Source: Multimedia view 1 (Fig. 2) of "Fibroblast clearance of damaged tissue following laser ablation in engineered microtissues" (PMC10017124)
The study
The authors grow small engineered tissues in which 3T3 fibroblasts compact a collagen type I gel around flexible PDMS pillars, make a full-thickness gap in each tissue, and compare what follows after two modes of injury: tearing with a diamond microdissection knife, or ablation with a nanosecond-pulsed Nd:YAG laser.

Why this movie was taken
It is part of the basic comparison of the injury modes. Three tissues are stacked vertically and labelled: knife (top), 532 nm laser (middle), 1064 nm laser (bottom). No drug is mentioned for these tissues. The images are phase contrast, with no fluorescent marker; grey levels reflect phase shifts of light passing through the sample, so they can vary with tissue density or topography. The printed clock runs from 0.0 to 24.0 h after injury over 49 frames, i.e. about 30 min apart. Scale bars 100 µm. The opening in the middle of each tissue is the gap made by the injury. The pulse energies used for these two laser tissues are not stated.

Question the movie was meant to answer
How do the gap and the tissue around it change over time after injury, and does this differ between injury modes?

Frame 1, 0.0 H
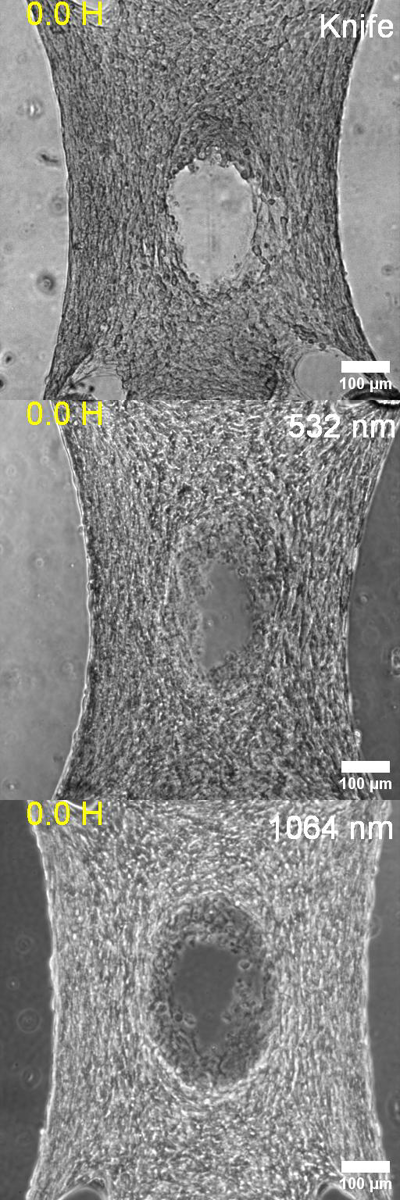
Each tissue is a living sheet of 3T3 fibroblasts in collagen type I, suspended between flexible PDMS pillars. Fibroblasts pull on collagen through actomyosin and integrin adhesions, and because the pillars resist, the tissue compacts and stays under tension. That tension shows in the inward-bowed free sides and in cells aligned along the length of the tissue, with pillars visible at the lower corners of the knife tissue. The experiment asks whether fibroblasts can close a full-thickness gap, and whether the way it was made changes how they do so.

At time zero all three gaps are open and longer along the tissue axis, as expected if lengthwise tension draws them out, although the shape of the injury may contribute. In the knife tissue, dense, fibrous tissue reaches almost to a ragged edge. Both laser gaps instead have a collar of disorganised, granular material, broadest and most sharply bounded in the 1064 nm tissue, where rounded bodies sit inside an oval border of aligned cells. This collar is probably killed or damaged cells and disrupted matrix, perhaps thinner than the surrounding tissue, but phase contrast cannot establish viability. The laser tissues may therefore have two edges: the opening itself and a boundary with intact tissue farther out.

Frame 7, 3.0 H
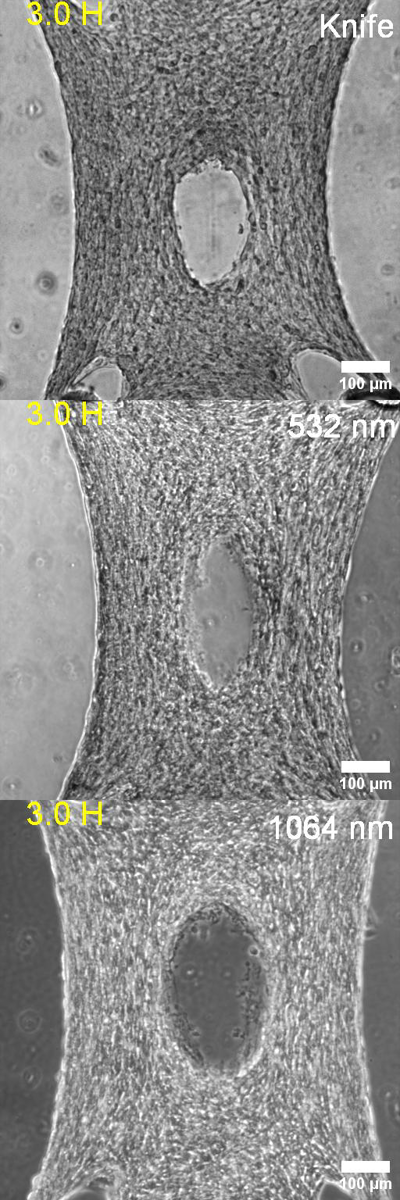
The two edges in the laser tissues move toward each other over these 3 h. The opening enlarges as the damaged collar thins, clearest at 1064 nm, while the surrounding border of dense, aligned tissue closes in by about a sixth in both length and width. The early growth of the laser openings is therefore better read as loss of the collar than as the intact tissue tearing further. In a companion recording from this study, a laser-ablated tissue keeps a collagen fringe almost empty of nuclei, which shrinks back toward the border over hours. The collar here may likewise be mostly matrix that has lost its cells, reeled in by living fibroblasts at the border; shedding or proteolysis could also contribute, and small bodies now lie in the opening, perhaps released debris.

With little collar to clear, the knife gap shrinks modestly from the start, and its ragged edge becomes smoother. Fibroblasts pulling on matrix along the edge would do this. In a closely related 3T3-collagen model, edge cells crawled tangentially along the rim and no continuous actomyosin cable was found (PMC4799373).

All three tissues also narrow at the waist by about 4-6%. In the knife tissue the waist loses about as many micrometres as the gap does, so whole-tissue compaction could account for nearly all of its early narrowing.

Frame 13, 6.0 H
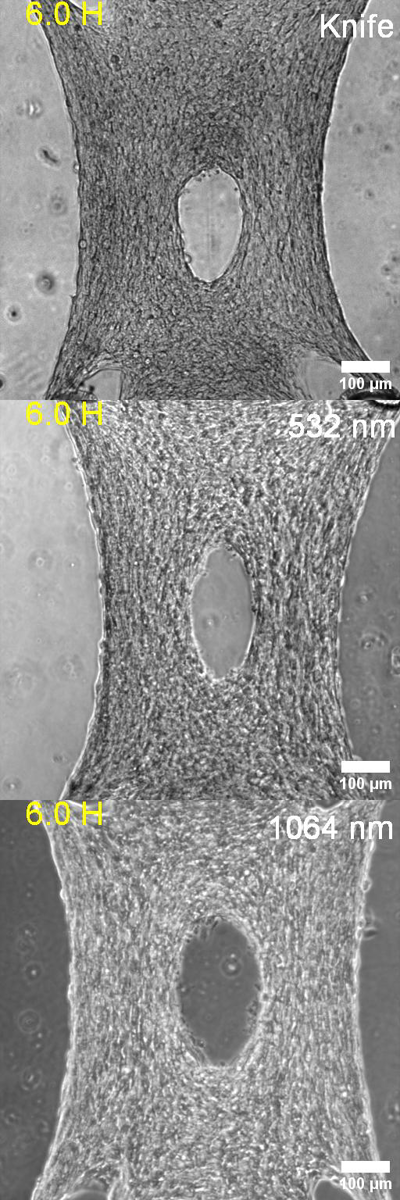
The laser tissues finish most of their clearing, so their two edges nearly merge into one. At 1064 nm, the surrounding fibroblast border moves inward while the opening stays nearly the same width, so the collar is lost mainly as the border advances over or draws it in. Its granular fringe disappears unevenly, lingering along one flank until about 5 h, with remnants at the upper end at 6 h. A rounded body that sat at the rim ends up out in the opening, so some shedding probably contributes too. The 532 nm tissue, with less to clear, already has a well-defined rim, smooth except for a notch near its upper end.

The knife gap keeps shrinking at about its earlier pace, losing roughly a fifth of its area, and no cell sheet or strands span any gap. All three waists narrow further, the knife waist again by about as much as its gap, so actomyosin compaction of the whole tissue probably still carries most of that rim movement. With their collars mostly gone, the laser gaps now have a largely continuous fibroblast edge, as the knife gap had much earlier.

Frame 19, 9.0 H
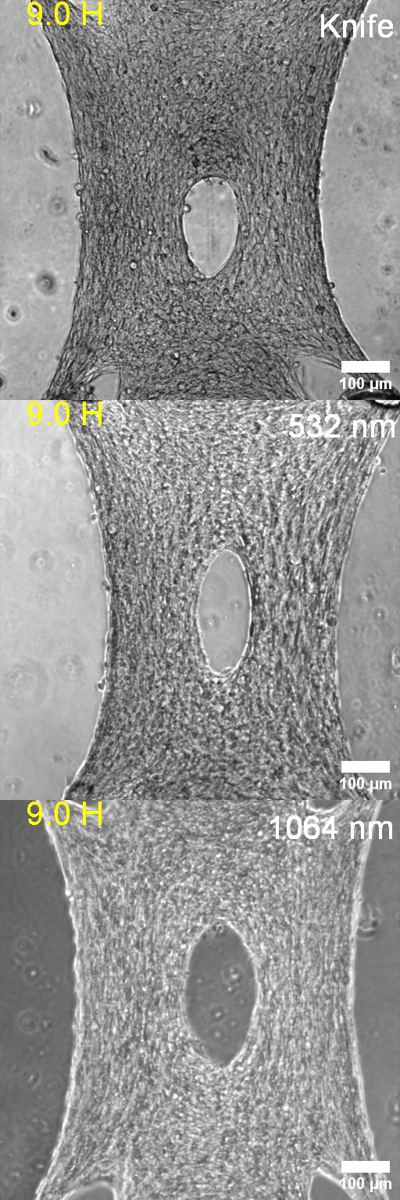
All three tissues now share one phase, with fibroblasts drawing in a continuous, smoothing rim. The knife gap shrinks in both length and width, while the laser gaps mainly narrow and barely shorten. Lengthwise tension between the pillars probably opposes closure at the gap ends, though that alone doesn't explain why the knife gap differs.

The 532 nm rim loses the notch near its upper end by about 7.5 h, and elongated cells line its flank, consistent with tension along the edge. At 1064 nm, the remaining fringe mostly clears and the outline becomes spindle-shaped. Both laser openings now clearly get smaller, so closure has overtaken loss of the collar.

The source of the narrowing now differs. In both laser tissues the waist loses about as many micrometres as the gap, so the flanks keep their width and may simply shift inward together as the tissue compacts. In the knife tissue the waist nearly stops narrowing while the gap loses about 24 µm of width, so its flanks must spread or be drawn into the gap. Tangential crawling, rim contraction or matrix assembly could do this; no cells visibly bridge any gap.

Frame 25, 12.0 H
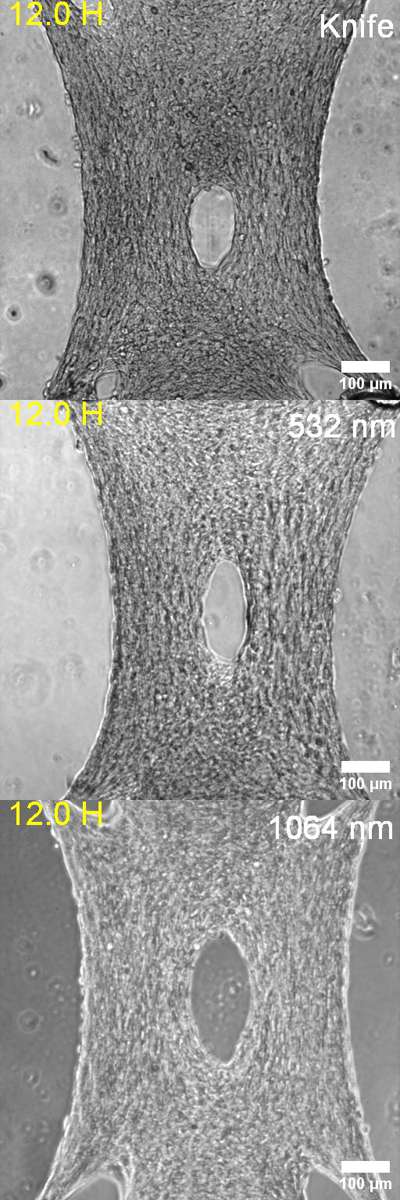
Fibroblasts in all three tissues keep drawing in their rims, steadily and without pause, and the ends of the gaps now take part. The knife gap loses roughly a fifth of both its length and width. The 532 nm gap, which earlier mainly narrowed, now shortens about as much; granular, bright tissue gathers at its lower end, possibly cells and matrix pulled into the tip. The 1064 nm gap still narrows more than it shortens, with pointed ends, and the last dark remnant at its upper tip merges with the rim or is lost.

How tissue enters the gaps may differ. The knife flanks seem to widen slightly while the waist barely changes, so tissue is spreading or being drawn into the gap. Both laser waists narrow further with flanks nearly constant, so their flanks mostly shift inward together. At 1064 nm, the pillar-side margins also creep toward the centre, suggesting continued lengthwise actomyosin contraction, which could aid shortening. No strands cross any gap, so traction along the rim remains likelier than bridging.

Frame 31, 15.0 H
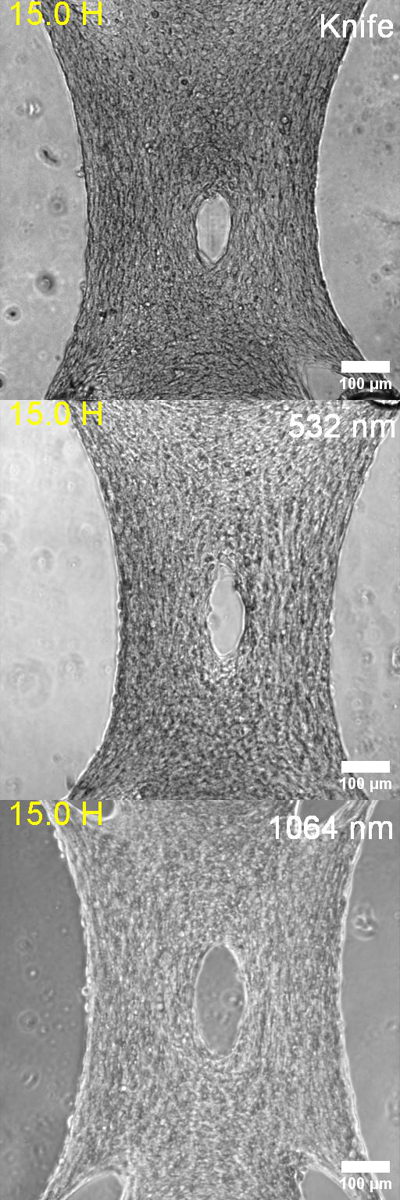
Fibroblasts keep shrinking all three gaps, and closure at the ends becomes more prominent in the laser tissues. At 1064 nm the opening now shortens about as much as it narrows, roughly a sixth each, and its pointed ends become blunter. Curved, aligned tissue wraps its lower end, so cells there are probably pulling along the rim as well as lengthwise.

At 532 nm, a fine arc spans the narrow upper tip from about 14 h, with thin-looking material behind it. This is the first sign of bridging, probably cell processes or matrix cutting across the tip, although a fold or tissue edge at another depth could look similar. By 15 h the rim is scalloped, with a small bulge into the gap, which suggests local cell protrusion or uneven pulling.

The knife gap loses about a fifth of both its width and length, but its waist narrows by only about half as many micrometres as the gap, so tissue still spreads or is drawn inward from the flanks. In both laser tissues the waist narrows by about as much as the gap, consistent with flanks shifting inward under continuing actomyosin compaction.

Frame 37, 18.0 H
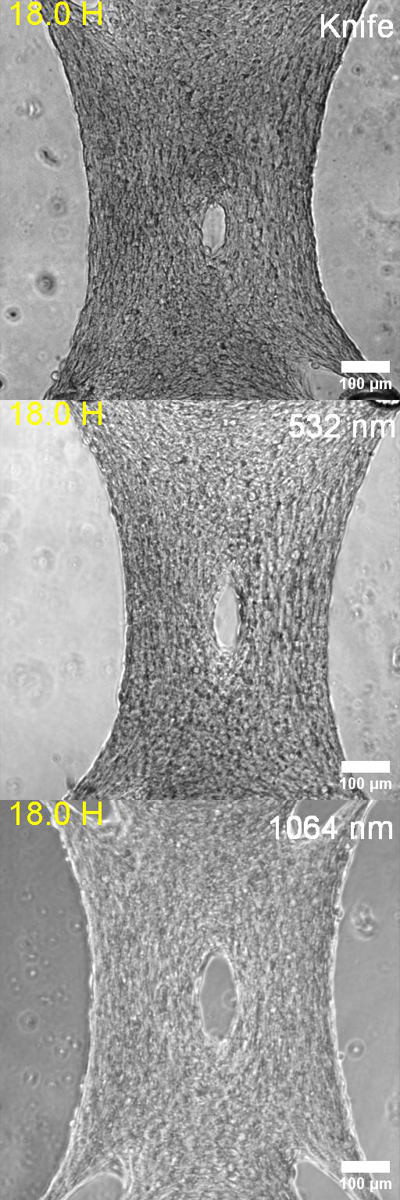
Fibroblasts keep closing all three gaps, and the tip of the 532 nm gap fills by bridging. The arc seen earlier becomes the upper rim by about 16 h, and textured material replaces the thin area behind it. That supports cells or matrix sealing off the narrow end over a fold, although fine, oblique lines still show in the tip at 17-17.5 h, so the new tissue is probably thin and being remodelled.

The rest of that rim behaves dynamically. The bulge on one flank smooths out by 16.5 h, then the opposite flank scallops near 17.5 h and partly smooths again. Alternating local protrusion and contraction would explain this better than a uniform purse-string, as would the uncorrelated crawling of edge cells reported in similar tissues (PMC4799373).

The knife gap loses roughly a third of its width and a quarter of its length; the 1064 nm gap loses about a fifth and a quarter, so its ends now close at least as fast as its sides. Only the knife gap narrows clearly more than its waist, so its flanks still spread or are drawn inward. In both laser tissues the waist keeps pace with the gap, as expected from whole-tissue compaction. The 1064 nm gap remains the largest.

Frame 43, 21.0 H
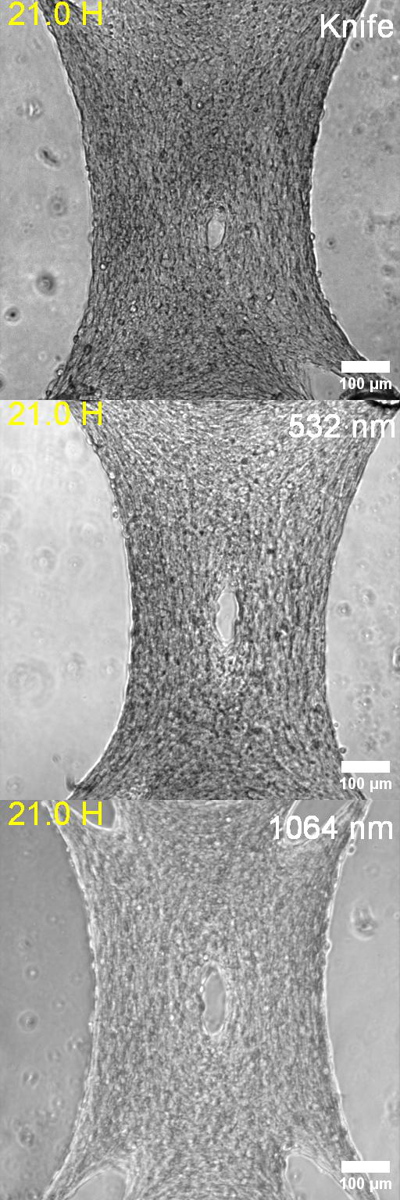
Fibroblasts continue to draw in all three rims. The knife gap, now the smallest, loses about a third of both its length and its width. The 1064 nm gap narrows by roughly two fifths but shortens by only about a quarter, becoming a slim spindle. Its pillar-side margins creep farther inward, which fits continued lengthwise contraction, and at 21 h one flank bulges into the opening beside a dark body, probably a cell at the rim pushing or being pulled in.

The knife waist barely narrows, so its closure needs more than whole-tissue compaction, probably cells crawling along the rim and adding tissue at both flanks and ends. In the laser tissues the waists still narrow steadily. At 532 nm this is enough to explain the narrowing of the gap; at 1064 nm it accounts for most of it.

At 532 nm, the angular edge on one flank smooths while a small bulge forms on the other by about 20 h and persists, again favouring local protrusion or uneven pulling. The upper rim recedes, leaving thin, finely streaked tissue behind it, so bridging probably continues there. None of the gaps has closed.

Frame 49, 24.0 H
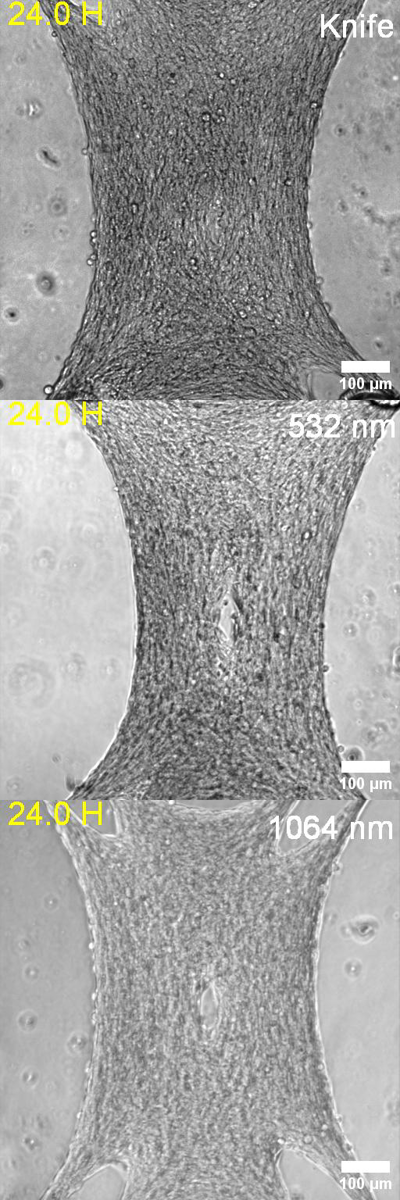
Fibroblasts in the knife tissue seal their gap: it shrinks to a small bright remnant by 22 h, and textured tissue covers the site by about 22.5-23 h, although a change of focus at 22 h blurs the exact moment. The waist hardly changes meanwhile, so whole-tissue compaction cannot account for this last step; cells and matrix probably met across the small opening. A faint, lighter patch persists, perhaps thinner new tissue. In similar tissues a single cell layer on new fibronectin closes the gap and then thickens (PMC4799373), but phase contrast cannot show whether full thickness or strength is restored here.

Both laser tissues are close behind, each with an open slit about 100 µm long and 30-35 µm wide. At 1064 nm the slit keeps a crisp rim, and its interior is nearly as featureless as the cell-free medium outside, so no covering layer is evident. This gap, long the largest, has now caught up with the 532 nm one. At 532 nm, streaked tissue fills the upper tip, a dark body appears there from 22 h, and a larger one sits on the rim from 23.5 h, possibly cells entering or debris. The waists of both laser tissues narrow slightly, so actomyosin compaction still contributes. The knife gap thus closes first here, but with one tissue per mode and different starting gaps, injury mode cannot be singled out as the cause.

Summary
Fibroblasts hold each collagen tissue under tension against its pillars, and the same pulling appears to help close a full-thickness gap. At 0 h the knife gap has dense tissue almost to its ragged edge, whereas both laser gaps carry a granular, probably damaged collar, widest at 1064 nm. Over about 6 h fibroblasts at the surrounding border draw inward and the collar disappears, so the laser openings first enlarge as the outer border shrinks, clearest at 1064 nm. The knife gap shrinks from the start.

From about 6 to 21 h all three rims move inward as continuous edges, but not in the same way. In the laser tissues the waist narrows by about as much as the gap (roughly 100 µm at 532 nm, 130 µm at 1064 nm), so whole-tissue compaction could carry the flanks together. The knife gap narrows by about 100 µm while its waist loses only about 50 µm, so spreading, rim contraction or migration must add tissue. From 14 h the upper tip of the 532 nm gap appears to fill by bridging. Textured tissue covers the knife gap by about 22.5-23 h. At 24 h both laser gaps remain small, open slits of similar size.

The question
The movie answers partly. It clearly shows how the gaps change: the laser tissues clear a collar before net closure (0 to 6 h), the knife tissue has almost none to clear, and all then close gradually (6, 12 and 18 h). The knife gap is covered by 24 h; both laser sites still show slits. The knife gap is only a little smaller than the 532 nm gap at 6 h, yet the 532 nm slit persists, and the much larger 1064 nm gap catches up with it by 24 h, so initial size may not explain everything. With one tissue per mode, unstated pulse energies and different starting damage, the movie cannot attribute closing speed to injury mode. Phase contrast also cannot show cell death, thickness or restored strength.

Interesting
1. Fibroblasts clear the laser collar within about 6 h as the dense border advances. In a companion recording from this study, a laser-ablated tissue has a collagen fringe nearly empty of nuclei that shrinks back to the border, so reeling in cell-poor matrix is likely; digestion and some shedding remain possible. The clearing is certain, the mechanism is not. Viability dyes, labelled collagen, and myosin or protease inhibitors would separate these.

2. Compaction can account for most laser-gap narrowing after 6 h but only about half in the knife tissue. Both laser waists narrow by about a quarter over 24 h, against a fifth in the knife tissue, and at 1064 nm the pillar-side margins at both ends move inward, which argues against drift. Laser injury might raise contractility or leave rim cells less able to fill the gap, or these tissues might simply have been less compacted. I am confident of the movement, not the cause. Pillar-force measurements in replicate injured and uninjured tissues would test it.

3. The 532 nm rim scallops on alternating sides, and its narrow upper tip fills before the rest. This favours local protrusion and bridging over a uniform purse-string, with moderate confidence. It fits a related 3T3-collagen model in which contraction came first, then edge cells crawled tangentially and laid fibronectin into the gap, without a purse-string (PMC4799373). Live actin, fibronectin and collagen imaging in three dimensions, with rim laser cuts, could test this here.

